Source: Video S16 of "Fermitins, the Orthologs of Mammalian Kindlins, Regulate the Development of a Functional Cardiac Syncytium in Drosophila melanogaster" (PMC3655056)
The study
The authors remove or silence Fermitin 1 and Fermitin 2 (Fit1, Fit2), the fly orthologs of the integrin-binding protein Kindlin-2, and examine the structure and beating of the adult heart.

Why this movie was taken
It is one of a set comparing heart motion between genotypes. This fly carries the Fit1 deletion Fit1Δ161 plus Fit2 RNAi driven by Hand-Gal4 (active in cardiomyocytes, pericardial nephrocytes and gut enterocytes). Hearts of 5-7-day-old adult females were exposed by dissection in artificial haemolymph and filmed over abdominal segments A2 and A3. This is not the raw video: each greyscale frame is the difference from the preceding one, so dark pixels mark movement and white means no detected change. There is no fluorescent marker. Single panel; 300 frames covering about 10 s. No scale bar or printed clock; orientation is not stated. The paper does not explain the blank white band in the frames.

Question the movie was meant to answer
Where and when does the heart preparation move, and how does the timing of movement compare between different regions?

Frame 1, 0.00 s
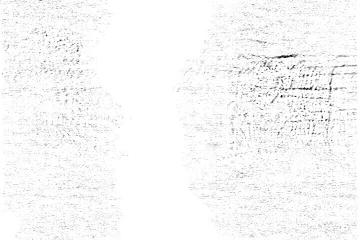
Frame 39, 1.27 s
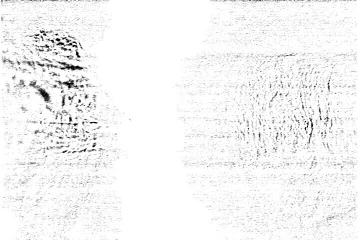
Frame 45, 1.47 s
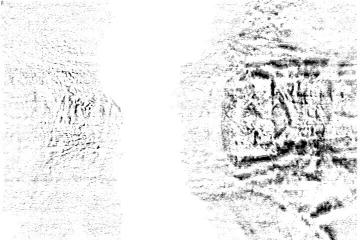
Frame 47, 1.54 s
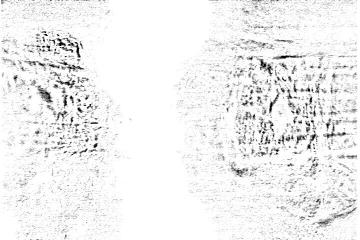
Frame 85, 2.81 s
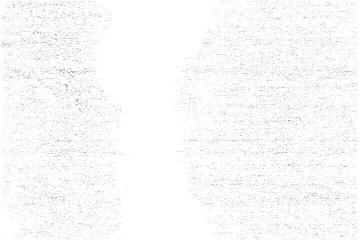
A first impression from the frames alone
Fast alternating run between the two regions, ended by a missed beat and 1.4 s of neighbour silence. From the noted times, the regions take turns: first region 0.90 s, neighbour narrowing about 1.0-1.07, first 1.24, neighbour about 1.37-1.44, first 1.54, neighbour about 1.77, first 1.84 s. The first region's intervals here are 0.30-0.34 s, against its usual 0.43 s. The run stops when the 1.84 s beat meets a neighbour that is still narrow and gets no answer. The neighbour then shows no beat of its own until 3.41 s. Inference: activity may be bouncing between the regions (echo or re-entry, for example using the two cell rows as separate paths) until it meets refractory muscle. The notes treat these as separate irregular beats. Two fast, weakly linked pacemakers could also alternate by chance.

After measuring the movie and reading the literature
Two loosely linked heart regions, no proven echo
In one fly heart whose muscle cells are poorly joined, two regions briefly appear to take turns beating fast, but such runs are no commoner than chance and nothing measured shows a wave bouncing between them.

The first reader saw two regions of a Fermitin-depleted fly heart beat in quick alternation for about a second, after which the right-hand region fell silent. The sequence is real. Video S15 is the raw recording behind this subtracted movie, so the walls could be followed directly. Contractions begin at left 0.93, right 0.96, left 1.29, right 1.37, left 1.57, right 1.76 and left 1.87 s. Left intervals shorten to 0.28-0.37 s from a usual 0.44 s. The last left beat arrives while the right wall is still narrowed, and the right region is then quiet until about 3.4 s. The first pair is almost simultaneous, and the right region is only slightly faster than its common interval.

The electrical tests the echo idea needs, voltage or calcium along the whole tube, cannot be run here. The motion tests that can be run came out against it. Alternation across the movie equals that of shuffled or shifted beat trains (longest run 9, chance median 9; short-interval run p about 0.15). Of seven early left beats, four had no right contraction in between. An early left beat followed 2 of 9 close left-right pairs and 5 of 16 unpaired left beats. Relaxed right muscle ignored several later left beats, so silence need not mean refractoriness. The right beat at 1.76 s was preceded by an outward bulge, read by inference as filling from a segment off screen rather than a wave returning from the left. In the echo's favour, left beats 3-6 frames after right ones were somewhat frequent (7 of 15 against 3.9, p=0.10), and two isolated return beats cannot be excluded.

The simplest account, for this one heart, is separately driven and loosely linked regions that fall into alternation by chance. Weak coupling remains a lead only: 10 of 15 right contractions start within three frames after a left one, but correcting for the choice of window gives p=0.046 or 0.061, and timing from the first right movement removes it (p=0.22, 0.34).

Controls S9 and S13 beat in synchrony. S7, where both Fermitins are silenced, shows regions out of step; S3, the same genotype, does not in the field filmed. The paper already reports the loss of synchrony and attributes it to failed coupling of cardiomyocytes (Figs 2-6), without analysing beat order. Talin-depleted and myotonic dystrophy fly hearts are also described as contracting asynchronously. The run is an ordinary stretch of a published phenotype.

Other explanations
1. Echo or re-entry ended by refractory muscle: about 7%. For: event order, short L intervals, L 56.8 meeting a narrowed neighbour, and 2 of 9 close L-R pairs followed by an early L (39.7-42.0-47.9 and 174.6-177.0-181.7). L beats 3-6 frames after R: 7 of 15 against 3.9 expected, p=0.10, in its favour but not significant. Against: 5 of 16 unpaired L beats are also followed by an early L; 4 of 7 early L beats have no R; relaxed R fails to answer; bulge before R 53.6; R-to-L delays in the two triplets and the run vary (5.9, 4.7, 3.2 frames).
2. A common off-screen driver giving some near-simultaneous movements: about 13%. For: first R movement within about 1 frame of an L onset in 6 of 15 beats (28, 105, 140.4, 175, 227, 240). Against: many L beats without R. It can coexist with separate drives.
3. Passive traction or subtraction artefact as the source of the run: about 5%. Against: both left walls move inward together in the raw video, also while R is still. For: left PC2 follows R, so some passive drag exists.
4. The two cell rows as separate paths: untested; 30 frames/s did not resolve wave direction, and x-window onsets were noisy.

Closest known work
Nearest: PMC3655056 (opened), same heart and genotype; regional loss of synchrony scored by R2. Left over here: event-by-event timing, and the finding that alternation is at chance.
PMC4482443 (opened, passages): Talin depletion in larval fly hearts, reduced rhythmicity and apparent fibrillation from asynchronous myocyte contraction, rate unchanged; different protein and stage, no two-region timing in the passages seen.
PMC8623483 (opened, passages): review citing asynchronous contraction waves in fly DM1 heart models, described as conduction defects; different cause; primary paper not opened.
PMC3143160 (opened, passages): unc-45 knock-down, arrhythmia and asystoles; no regional timing in the passages seen.
PMC5459509 (opened, search terms only): hERG/KCNQ fly hearts; only a reference title on retrograde beats matched. That paper (Dulcis and Levine 2005) could not be opened.
Searches for fly re-entry or echo beats returned no matching fly work, a title and abstract search only.

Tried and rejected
Whole-region difference intensity mixes contraction, relaxation and drag; replaced by wall tracking in S15. Alternation tests against shuffled and shifted trains were null. Return of an early left beat after a close pair: 2 of 9 against 5 of 16 unpaired, null. L-to-R delay: nominal p=0.007, corrected 0.046/0.061, null from first movement; the 10-of-15 count ranged 8-10 over wall thresholds, and was 4 of 5 in the first half and 6 of 10 in the second. R-to-L at 3-6 frames: p=0.10. Wave direction within the right region unresolved; one right-lower tracking slip at frame 193 interpolated; right-wall peak displacement reached the 14 px search limit in some beats, which does not affect half-rise onsets at 4 px. A guessed article id for the DM1 study was the wrong paper and was not used.

